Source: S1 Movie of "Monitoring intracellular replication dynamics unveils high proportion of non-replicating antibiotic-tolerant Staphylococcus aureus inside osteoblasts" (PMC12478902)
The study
The authors infect a human osteoblastic cell line (MG-63) with S. aureus, film single host cells by automated spinning-disk confocal microscopy (40x objective), and follow the bacteria inside them, with or without antibiotics (rifampicin, ciprofloxacin).

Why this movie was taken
It is one of the single-cell examples from the basic description of infection without rifampicin or ciprofloxacin. The bacteria are the SH1000 reference strain. Red is CellTracker Red CMTPX, labelling the osteoblast. Green is GFP made constitutively by the bacteria; its area is used as a measure of bacterial population size. Blue is eFluor-450, a dye loaded onto the bacteria before infection and diluted two-fold at each division. Green and blue together look cyan. Bacteria and cells were co-incubated for 2 h, then lysostaphin was added to kill extracellular bacteria and kept throughout; this addition is time zero. Single panel, one frame per hour, clock printed in hours post-infection (1 to 25 hpi). Scale bar 10 µm.

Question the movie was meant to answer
What happens to the bacterial green and blue signals, and to the host cell, over about a day of infection?

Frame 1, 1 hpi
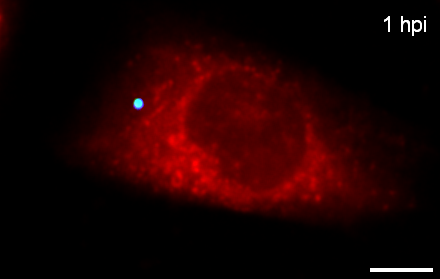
The osteoblast has taken in what looks like one coccus, or a tight pair, early in an encounter that may already be up to three hours old, because co-incubation began two hours before time zero. A single spot about 1.5 µm across sits in the thin cytoplasm well away from the nucleus, and blur makes one cell hard to tell from a freshly divided pair. In other work, S. aureus coats itself with host fibronectin and is drawn in through integrins (PMC9684519), usually ending up in an endosome that matures toward an acidic phagolysosome; there it may be killed, persist without dividing, or multiply and sometimes escape. No marker here shows the compartment. Lysostaphin digests the pentaglycine bridges of staphylococcal walls outside the host cell, so a bacterium surviving now is probably internal.

The two bacterial reporters separate growth from mere survival. GFP is continually remade and tracks bacterial mass, whereas eFluor-450 is a fixed stock halved at each division. This coccus is strong in both, so it has probably divided rarely, if at all, since loading, although both signals are too bright on this display to exclude one division.

The host appears healthy: spread flat, with an intact oval nucleus, CellTracker retained in the cytoplasm and many perinuclear vesicles. The film will ask whether the bacterium grows, and whether the osteoblast survives it.

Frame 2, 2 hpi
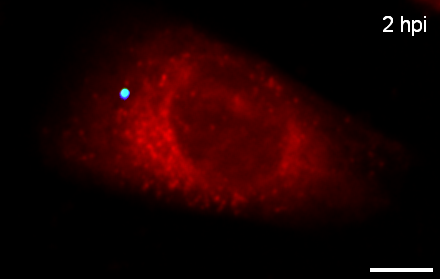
The bacterium has survived another hour inside the osteoblast without detectable growth. It remains one compact spot of much the same size, still strong in GFP and eFluor-450. In rich broth S. aureus doubles in roughly half an hour, so unrestrained growth would have produced about four cells and a four-fold dilution of the dye. The coccus is therefore probably in lag, adjusting to the acid, oxidants and limited nutrients of a phagosome, although a single division could hide in so bright and blurred a spot. The eFluor fringe along one edge is probably an offset between channels, not a dividing daughter.

The osteoblast shifts slightly as a whole, and the bacterium travels with it, staying within about 1 µm of its earlier place relative to the nucleus. That fits a coccus held inside the cell. The host's vesicles have rearranged around the nucleus, as ordinary traffic would do, and the cell stays spread, showing no sign of damage.

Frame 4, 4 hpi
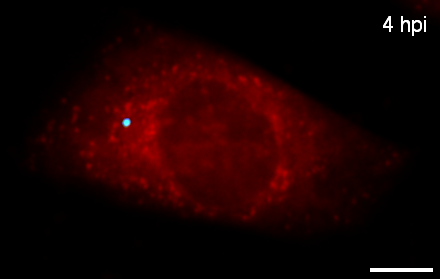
The bacterium is still surviving without multiplying, while the osteoblast carries it inward. It remains a single round spot, if anything slightly smaller (about 1.3 µm), and still strong in both GFP and eFluor-450. After four hours a rapidly growing coccus would have formed a cluster, so the lag or growth arrest continues. The signals look close to saturated, so a modest loss of dye could go unseen. The eFluor fringe has nearly gone without a second coccus appearing, which supports reading it as an offset.

Between 2 and 3 hpi the gap between coccus and nuclear edge shrank from roughly 8 to 5 µm; the coccus then held nearly the same place relative to the nucleus, among the perinuclear vesicles. This would fit dynein hauling its endosome along microtubules toward lysosomes, though drifting cytoplasm could do the same.

The osteoblast redistributes its vesicles around the nucleus while staying spread and intact, as a healthy cell would.

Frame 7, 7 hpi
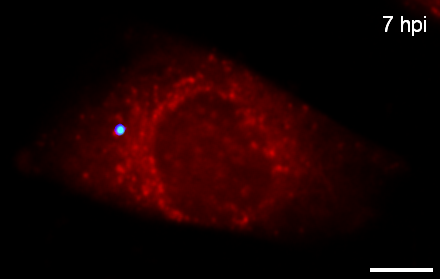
The coccus persists intact but non-growing, or nearly so, seven hours after lysostaphin was added. It is still a single spot of about 1.3 to 1.7 µm, and eFluor-450 stays strong. Even slow doubling every two hours should by now have produced several cocci and visibly diluted the dye, so this looks more like prolonged arrest than a short lag. Retained GFP fits an intact bacterium but does not prove a living one, because GFP is stable. The eFluor rim around the GFP core is more obvious at 7 hpi, which could mean GFP is dimming as its compartment acidifies, but a similar rim appeared at 5 hpi, so focus or channel offset may explain it.

The inward transport I suggested was not sustained: the coccus moved out to about 7 to 8 µm from the nucleus by 5 hpi, stayed there, then returned to about 5.5 µm. That fits an endosome pulled both ways by motors, or shifting cytoplasm. A CellTracker-bright vesicle now touches it, though fusion cannot be judged.

The osteoblast stays spread and keeps most of its dye, its vesicles regrouping around an intact nucleus, so it shows no injury.

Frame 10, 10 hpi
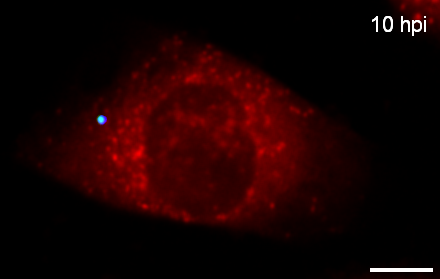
The coccus still does not multiply ten hours after lysostaphin was added, so it looks like a persistent, non-growing bacterium rather than one in a slow lag. It remains a single spot of about 1.5 µm with strong eFluor-450; doubling even every three hours should have given around eight cocci.

Its GFP is, however, slipping relative to the dye. The GFP-bright area at 8 to 10 hpi is only about half to 60% of that at 1 hpi, while the dye-bright area has shrunk by only about a quarter. Division would lower the dye and raise GFP, so this is the opposite of growth. The coccus may be making less GFP, or its compartment may be quenching it; bleaching or a coccus riding higher or lower in the cell could do the same. The eFluor rim switches sides and nearly vanishes at 9 hpi, so the rim's position is no evidence either way.

The coccus lies about 7 µm from the nucleus by 8 hpi and holds that spacing, again fitting back-and-forth transport or shifting cytoplasm. Its contact with the CellTracker-bright vesicle did not last.

The osteoblast thins or retracts its end farthest from the bacterium by 10 hpi, but its nucleus and dye remain intact, which fits ordinary motility more than injury.

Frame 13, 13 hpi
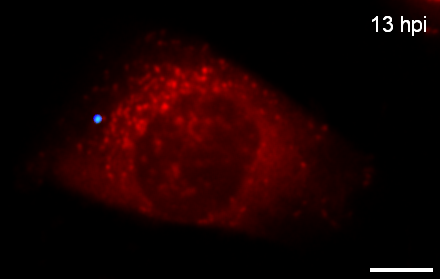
The coccus still persists without multiplying at 13 hpi, and its GFP weakens further. It remains a single spot of about 1.2 to 1.5 µm with strong eFluor-450, so there has been no outgrowth. Its GFP-bright area drops to about a third of that at 1 hpi and its core no longer reaches full display brightness, continuing the slow fall of the preceding hours rather than appearing from nothing. Growth would dilute eFluor-450 rather than GFP. The fall could mean less GFP synthesis, quenching by acid or oxidants, bleaching, or a coccus that has moved out of the best focal plane; in neutrophils, phagosomal oxidants quench GFP inside S. aureus as they kill it (PMC9900177), but nothing here reports that in the osteoblast. The host's vesicles stay sharp, so the whole cell is not out of focus.

The coccus moves out to about 9 µm from the nucleus by 12 hpi, then returns to about 7.5 µm, again without sustained delivery inward.

The osteoblast gathers its CellTracker-bright vesicles into a dense arc along the nuclear side facing the bacterium's end of the cell, perhaps around its microtubule-organising centre. The coccus lies at the arc's outer margin, so the vesicles need not be responding to it. The far end re-extends only a micrometre or two by 12 hpi and has largely given that up at 13 hpi, so the cell is shifting its shape without damage.

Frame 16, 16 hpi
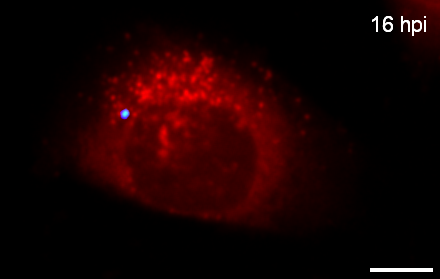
The osteoblast now draws the coccus in beside its nucleus, the closest approach yet, but the bacterium still does not multiply. It moves inward a little each hour, then faster between 15 and 16 hpi, so its gap to the nuclear edge falls from about 7 to about 2 µm. The nucleus shifts toward it by only 1 to 2 µm, so much of the approach is the bacterium's own displacement. It now lies among CellTracker-bright vesicles, as expected if its compartment travels with other endosomes along microtubules, though retraction of the surrounding cytoplasm could carry it too. Proximity does not show fusion with lysosomes.

The GFP loss seen at 13 hpi is not a one-frame lapse. The GFP core brightens only slightly from 14 to 16 hpi and its area stays below half of that at 1 hpi, so the weakening has lasted several hours and began before the coccus reached the nucleus. eFluor-450 stays strong, and the slightly oval spot at 16 hpi is not evidence of division.

The osteoblast packs its vesicles into a dense cap on one side of the nucleus and draws in the end nearest the bacterium, while its far end becomes fainter. It shows no blebbing or sudden dye loss, so modest contraction or ordinary motility is likelier than death.

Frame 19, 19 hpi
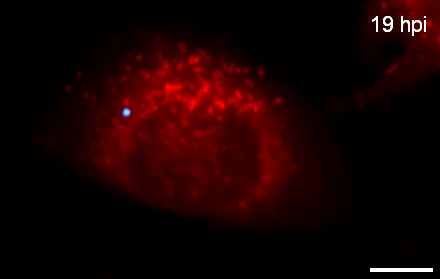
The osteoblast now keeps the coccus close to its nucleus, and the bacterium still does not multiply. The coccus slips out to about 3.5 µm from the nuclear edge by 17 to 18 hpi and is back near 3 µm at 19 hpi. The inward move therefore largely holds, as if its compartment were now tethered or jostled among perinuclear endosomes; lysosomal fusion remains unseen.

At 19 hpi the bacterium is one round spot of about 1.3 µm with strong eFluor-450. Even one division every six hours should have given about eight cocci, so the arrest is deep. Its GFP stays low, at about 40% of its area at 1 hpi, so the weakening has settled into a plateau rather than progressing to loss. A dormant bacterium making little GFP, a dead one holding stable GFP, or partial quenching would each fit. The eFluor rim switches sides and nearly vanishes again, so it is not a daughter.

The osteoblast keeps its vesicles massed in the cap on one flank of the nucleus, where about 70% of them now lie, with a few passing over the nucleus itself. Its outline is somewhat smaller than in the first hours, but it keeps its dye and shows no blebbing. A neighbouring cell extends a thin process toward it by 19 hpi, suggesting that cells here remain motile.

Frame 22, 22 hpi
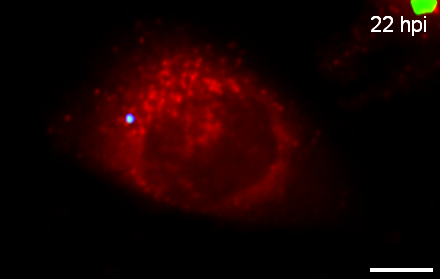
The same SH1000 population now shows two fates: bacteria in the neighbouring osteoblast have multiplied while our coccus stays arrested. A compact bacterial mass over 3 µm across comes into view within the neighbour at 20 hpi, with a core very bright in eFluor-450. At 21 hpi only a weak patch of dye remains, and by 22 hpi the mass is at least 4 µm wide, bright in GFP, with no dye visible. A large dye-poor, GFP-bright mass fits earlier division. The dye's disappearance within two hours does not: division halves dye per cell but conserves the total, and the visible mass hardly enlarges. More likely a dye-bright, undivided coccus lay with or over the mass at 20 hpi and then moved away or out of focus, or different parts of a bigger population are passing through view. When growth began cannot be told, since its start was out of view and part is cut off.

Our coccus remains a single spot of about 1.5 µm, 4 to 5 µm from the nucleus at 20 to 21 hpi and somewhat nearer at 22 hpi. Its dye is strong and its GFP, still about half its starting area, is a little brighter than at 20 hpi. Since growth is possible next door, general culture conditions alone cannot explain its arrest; its compartment, its host or its own physiological state might.

Our osteoblast shifts vesicles from the cap toward the coccus at 21 hpi, then disperses some over the nucleus, and it remains intact.

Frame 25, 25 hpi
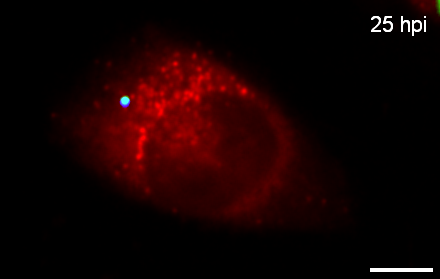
The osteoblast reaches 25 hpi alive-looking and still carrying a bacterium that has not detectably multiplied. The coccus remains one spot of about 1.5 µm with strong eFluor-450, whereas division even every eight hours should have produced about eight cocci and an eight-fold dye dilution. Its GFP, low since about 13 hpi and partly brighter at 23 hpi, dips at 24 hpi and then roughly doubles within an hour to nearly its extent at 1 hpi. Such a return rules against permanent degradation or bleaching as the whole explanation. A change in the coccus's height in the cell is the simplest reason, but relief of quenching or renewed GFP synthesis would also fit, and the last would mean it is alive. Without rifampicin or ciprofloxacin, the arrest probably reflects the intracellular environment or the coccus's own state; only regrowth could distinguish dormancy from death.

The tethering I suggested at 19 hpi now looks wrong: the coccus nearly reaches the nucleus at 23 hpi, then moves about 4 µm outward and another 4 µm along the cytoplasm, fitting continued endosomal transport or cytoplasmic drift. Some host vesicles line up beside the nucleus, perhaps along a microtubule.

The osteoblast has drawn in over the day to roughly four-fifths of its starting footprint, with CellTracker fading gradually, but its nucleus and outline stay whole. The neighbour's bacterial mass leaves view by 23 hpi, and only an edge returns at 25 hpi as the neighbour withdraws its thin processes, so its outcome is unknown.

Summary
An osteoblast that takes up *S. aureus* may kill it, hold it without growth or become its growth niche. GFP follows bacterial mass, while eFluor-450 falls by half at each division, so together they distinguish growth from persistence. Here the osteoblast carries one coccus, or an unresolved tight pair, from 1 to 25 hpi. The bacterium stays a spot of about 1.2 to 1.7 µm with strong dye, so it shows no detectable multiplication. Its GFP does change: the GFP-bright area falls to about half by 8 to 10 hpi, stays near 40% from 13 to 20 hpi, partly returns, dips at 24 hpi and is almost back to its starting extent at 25 hpi.

The coccus is not fixed in place: it lies up to about 9 µm from the nucleus at 12 hpi, comes within about 2 µm at 16 and 23 hpi, and moves out again afterwards. Endosomal transport or cytoplasmic drift could do this. The osteoblast masses its vesicles on one flank of the nucleus between 13 and 19 hpi. It survives with an intact nucleus, but its footprint shrinks by about a fifth and CellTracker fades by about 30%, mostly early. Between 20 and 22 hpi, a neighbouring cell shows a large GFP-bright mass, dye-poor by the end.

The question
In the main osteoblast, both bacterial signals persist for a day: GFP area never expands and for many hours shrinks, eFluor-450 is not visibly diluted, and the host survives. Comparing 1, 4, 13, 19 and 25 hpi shows this, and the hourly frames between agree. The study's other SH1000 movies show what the alternatives look like: GFP area about doubling with slow replication (S2), and a dye-free cluster filling the cell before the host rounds and collapses (S3). Neither happens here. The movie answers clearly for this cell that there was no outgrowth and no host death. It answers only partly overall. Near-saturated signals and blur could hide one division, and retained GFP cannot separate dormancy from death. The neighbour at 20 to 22 hpi suggests the opposite outcome, a grown GFP-bright, dye-poor mass, but its loss of dye within two hours is too fast for division and that cell's fate is unseen. One cell cannot give the frequency of either outcome.

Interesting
First, neighbouring osteoblasts in the same medium seem to hold bacteria with different fates. The compartment, the host's state or the bacterium's prior physiology could decide this. I am moderately sure of the contrast, but not of its cause. Filming many cells with LAMP1 and galectin-3 or cell-wall-targeting escape reporters would relate fate to compartment.

Second, the coccus's GFP weakens for many hours and then recovers without growth. Its height in the cell, reversible quenching, or reduced and resumed GFP synthesis could do this; I cannot choose, and in S3 non-dividing cocci also swing in GFP from hour to hour. In other work, antibiotic-exposed SH1000 persisters in macrophages do not divide yet still make new GFP (PMC7198484), so a living dormant cell is plausible. Z-stacks at each hour with a pH-insensitive second protein, bleaching the GFP and watching for recovery, or lysing the host and filming regrowth, would test this.

Third, the osteoblast's CellTracker-bright vesicles, densest between the coccus's end of the cell and the nucleus in the first hours, move to one flank of the nucleus by 15 to 19 hpi, then spread back partly toward the coccus's side. This could be microtubule-organising-centre repositioning, nuclear rotation, lysosome clustering or ageing dye. The redistribution is clear; any link to infection is a weak guess. Uninfected controls with LysoTracker and a centrosome marker, filmed every few seconds with and without nocodazole, would test it and show whether the coccus travels on microtubules.

